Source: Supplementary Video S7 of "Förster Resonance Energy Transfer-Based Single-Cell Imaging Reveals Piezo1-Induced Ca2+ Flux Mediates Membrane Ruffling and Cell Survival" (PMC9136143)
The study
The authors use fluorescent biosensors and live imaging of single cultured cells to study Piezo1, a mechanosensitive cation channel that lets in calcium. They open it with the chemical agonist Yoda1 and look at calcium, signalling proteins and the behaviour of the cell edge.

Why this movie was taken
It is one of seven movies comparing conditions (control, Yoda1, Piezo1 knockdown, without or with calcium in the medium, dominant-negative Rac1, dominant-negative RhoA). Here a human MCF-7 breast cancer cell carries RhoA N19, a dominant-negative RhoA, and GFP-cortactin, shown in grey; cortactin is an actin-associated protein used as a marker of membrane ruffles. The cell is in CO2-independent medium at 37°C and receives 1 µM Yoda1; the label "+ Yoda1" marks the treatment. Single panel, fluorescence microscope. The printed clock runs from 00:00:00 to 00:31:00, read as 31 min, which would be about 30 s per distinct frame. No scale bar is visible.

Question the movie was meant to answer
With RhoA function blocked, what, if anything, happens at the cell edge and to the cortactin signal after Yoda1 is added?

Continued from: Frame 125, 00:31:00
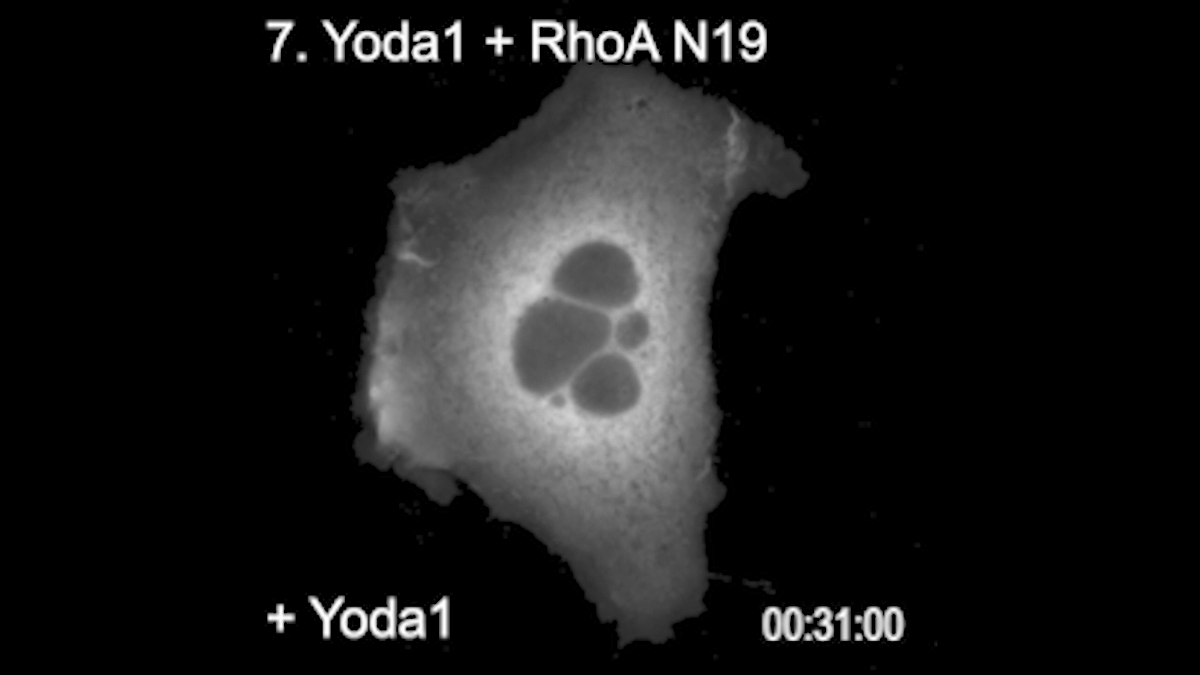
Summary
Yoda1 favours opening of Piezo1. Calcium entry can then act on Rho-family GTPases, and Rac1 typically drives the branched actin that binds cortactin. Only GFP-cortactin is seen here; calcium, Rac1 and RhoA activity are not. Before Yoda1 (00:00–05:00), this MCF-7 cell ruffled weakly at one pole while its left margin drew in slightly in one stretch and crept out in the next. About three minutes after the label appeared, small cortactin patches and scalloped margins spread along both long sides. From about 08:30 the cell pushed out thin, dim sheets and gathered a broad, crumpled cortactin-rich field on the lower left flank. By 16:00 a cortactin-rich ridge lay higher on that flank, probably where the sheet folded back. Ruffles then formed and dissolved within minutes, and activity shifted from the original pole to its neighbouring lobe. The crumpled field smoothed into a swelling by about 17:00. Some folds closed into rings at 27:00–28:00, and from about 24:00 one corner grew steadily into a lamellipodium by 31:00. The footprint grew 8–9%, although the body toward the far pole narrowed by about a quarter. Most cortactin stayed cytoplasmic.

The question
With RhoA N19 present, the cell still ruffles and protrudes after Yoda1, and cortactin gathers in transient patches and lines near the edge. Comparing 00:00 and 08:00 shows the modest onset; 16:00 shows the ridge and lamellipodia; 24:00 and 31:00 show that remodelling lasts. Area gained or lost at the edge rose from about 0.3% of the cell per two minutes before Yoda1 to about 2.5% at 08:00–14:00. In the companion movies, the Yoda1 cell without N19 protruded more: up to about 8% per two minutes, with its footprint growing almost 20%. The cell pair with dominant-negative Rac1 mostly stayed below 1% once the disturbance at drug addition had passed, and the control cell stayed near 1% or less. This fits a response that needs Rac1 more than RhoA activation, and it makes handling alone an unlikely cause. Each condition is shown by only one cell or pair, differing in shape and starting activity, so the smaller spread here cannot be assigned to RhoA block, nor is the completeness of the block known. Rac1 activity is not measured, and in A431 cells Yoda1 lowered growth-factor-induced Rac1 activation (PMC9012786), so the pathway may depend on cell type.

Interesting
First, several unequal compartments exclude cortactin throughout. They are probably nuclei or nuclear lobes with micronuclei, perhaps from failed cytokinesis under RhoA N19. I am fairly confident they are nuclear, less so of the cause. DNA staining, and division movies with and without N19, would test this.

Second, the left swelling persists about 14 minutes, from 17:00 to 31:00, whereas blebs usually retract within one to two (PMC4632591). It arises from a ruffled, cortactin-rich field and lies behind a dim sheet, so thick cytoplasm or a broad ruffle behind a lamellipodium seems likelier than a bleb, even one slowed by weak contractility. My confidence is moderate. A membrane marker, a volume dye, myosin imaging and confocal height measurements would separate these.

Third, dark rounded spaces appear within the pole fold from about 13:00, outlast its strands, and mostly vanish together between 27:00 and 27:30; rings form elsewhere at 27:00–28:00. They could be macropinosomes or open cups. I am unsure, since neither sealing nor inward movement is seen, and loss of the cortactin coat would fit both. Fluorescent dextran uptake, with and without Yoda1 or a macropinocytosis inhibitor, would decide.

